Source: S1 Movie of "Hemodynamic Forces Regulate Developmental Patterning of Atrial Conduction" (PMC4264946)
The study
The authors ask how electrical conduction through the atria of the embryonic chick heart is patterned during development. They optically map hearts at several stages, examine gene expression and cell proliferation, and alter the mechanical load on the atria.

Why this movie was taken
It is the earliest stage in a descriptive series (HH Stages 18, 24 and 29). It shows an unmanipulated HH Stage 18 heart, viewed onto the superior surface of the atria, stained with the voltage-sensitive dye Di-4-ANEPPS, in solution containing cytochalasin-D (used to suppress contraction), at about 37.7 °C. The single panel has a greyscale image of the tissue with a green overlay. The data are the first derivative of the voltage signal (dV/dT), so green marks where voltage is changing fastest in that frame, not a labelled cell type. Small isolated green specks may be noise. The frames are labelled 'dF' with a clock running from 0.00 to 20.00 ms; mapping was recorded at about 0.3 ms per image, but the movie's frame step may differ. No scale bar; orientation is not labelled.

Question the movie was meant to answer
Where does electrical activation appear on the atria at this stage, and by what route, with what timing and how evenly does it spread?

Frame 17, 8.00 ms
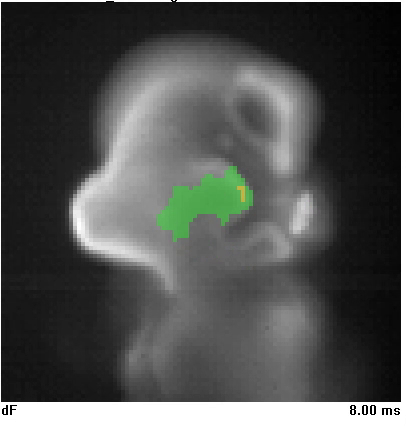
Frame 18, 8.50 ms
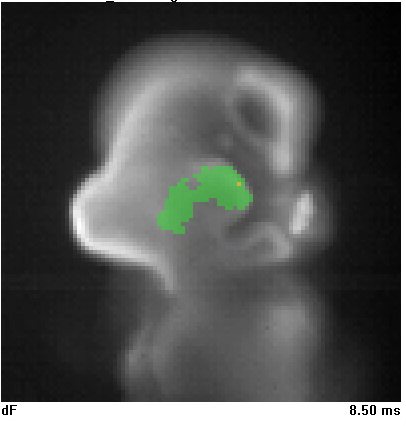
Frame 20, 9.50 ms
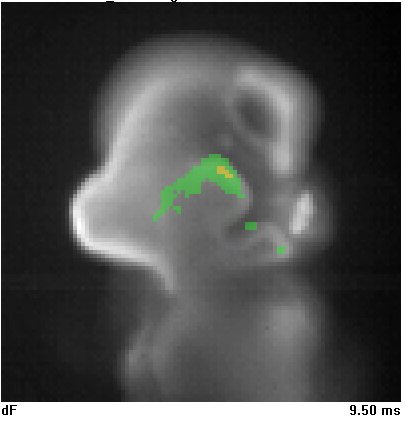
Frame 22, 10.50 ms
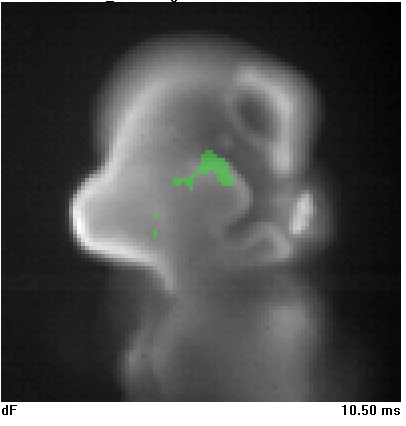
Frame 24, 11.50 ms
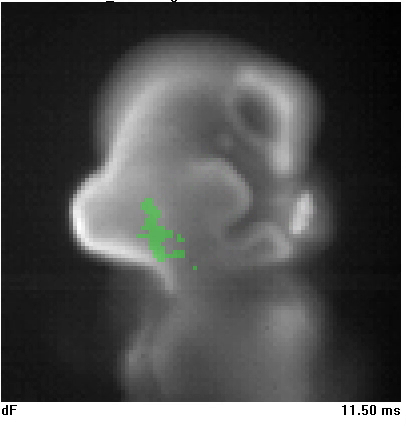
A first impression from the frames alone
Excitation pauses and almost dies out between two atrial lobes, then resumes. Seen: after steady early spread, the front facing the broad lobe gains almost nothing from 8.00 to 10.00 ms. Its limb thins, breaks into fragments and is down to two specks at 10.50 ms. A branched line appears at 11.00 ms, a ragged band at 11.50 ms, and by 13.00 ms a wide front is moving through the pouch. At a stage when the atrium is usually treated as one thin, uniform chamber, this is a marked unevenness in spread. Known: an expanding wave feeding a larger resting mass (source-sink mismatch), or a zone of weak gap-junction coupling, can delay conduction without blocking it. Inference: the lobes could already be separated by a functional slow zone. A groove or wall curving out of view, or upstrokes just under the display threshold, would look similar.

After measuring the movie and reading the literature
Heartbeat signal hesitates between embryo's right and left atrium
In one beat of one very young chick heart, the electrical wave stalls for about two to three milliseconds at the border between the future right and left atria before sweeping on, a delay the paper's authors themselves report in 9 of 11 hearts.

The cause of this pause was not tested: that would need raw traces, true surface distances and pacing from the left, none of which are available. What is seen comes from one beat of one stage 18 heart.

The wave enters at the sinoatrial junction, spreads over the right lobe, hesitates, then sweeps the left lobe. Green area falls from 3760 pixels at 8.00 ms to 792 at 11.00 and climbs to 5008 at 14.00. That dip overstates the pause, since much of it is the right lobe finishing. In the border strip alone, green falls from 440 to 72 pixels, then climbs to 2288. The firmer evidence is timing. In 18 of 21 rows the largest step in activation time lies at the border, with a median of 4.25 ms over 16 pixels; steps elsewhere have a median of 1.0 ms. Extrapolating from both lobes leaves about 2.4 to 2.8 ms unexplained. Projected speed is about 17 pixels per ms on either side and 5 between.

Some measurements go the other way. The three most dorsal rows lack the step. One timing measure also shifts at the bright left tip. The published isochrones are not strikingly crowded at the border by eye.

Noise and drift are excluded, and the border is brighter than the right lobe, which shows activity readily. The display threshold deepens the gap but would not make tissue beyond it late. A fold in the wall could account for part of the delay. In the stage 24 movie no row has a step above 1.1 ms, and stage 29 shows no stall; these are single hearts, viewed differently.

Weak coupling is a plausible cause: the paper shows Cx40 low beside the forming septum and describes Nav1.5 as uniform. That is a match of patterns, not proof. A small front feeding a larger lobe would also slow the wave.

The finding is not new. The authors cite this very movie for 'a region of action potential delay' along the forming primary atrial septum in 9 of 11 hearts, map it in Fig. 1A and relate it to Cx40 in Fig. 2A. The first reader's functional slow zone is their conclusion; its cause remains open.

What I did not find in print is small: the length of the delay here, and about 32 display cells that light twice, about 3 ms apart, the second time creeping rightward. Blur between neighbouring tissues would do this, and similar gaps occur elsewhere. I give a true double excitation 8%.

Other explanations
1. Geometry (wall folding out of the image plane): untested. A delay of 2.4-2.8 ms equals about 40-47 px of hidden path at lobe speed, in a zone about 24 px wide; no dark cleft is seen. About 20% as main cause; likely a contributor.
2. Display threshold: contributes to the near-vanishing of green; the HH 24 midline is also weak. Tissue beyond the border is late by both first-green and mid-time, which a local weak signal would not give. About 10% as main cause.
3. Source-sink mismatch (small front feeding a larger lobe): compatible, untested. About 30% as contributor.
4. Left side fired by a deep or dorsal route, with the roof border activated from the left: the missing step in the 3 most dorsal rows and the brief rightward second flash fit, as does optical blur. About 15%.
5. Noise, drift, splice: below 2%.

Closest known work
PMC4264946 (source; opened): same movie, border and delay, 9 of 11 hearts, with low Cx40. Left as new: only the delay's length in this one movie and the twice-green strip.
PMC13314122 (opened): cutting Bachmann's bundle in adult mouse delays left atrial activation; similar right-to-left delay, but surgical, adult and another species.
PMC11427115 (search opening only, not opened): late chick atrioventricular junction; different question.

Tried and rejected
Sub-threshold signal hidden in grey frames: only compression noise. Low brightness as the cause of the gap: rejected. Twice-green pixels as proof: rejected, not specific to the border. Whole-frame green area as the measure: weak, because much of its fall is the right lobe finishing. Mid-time alone: not specific, as it also gives an offset at the bright left tip. Five literature searches gave no other early chick interatrial delay; they match titles and abstracts only.

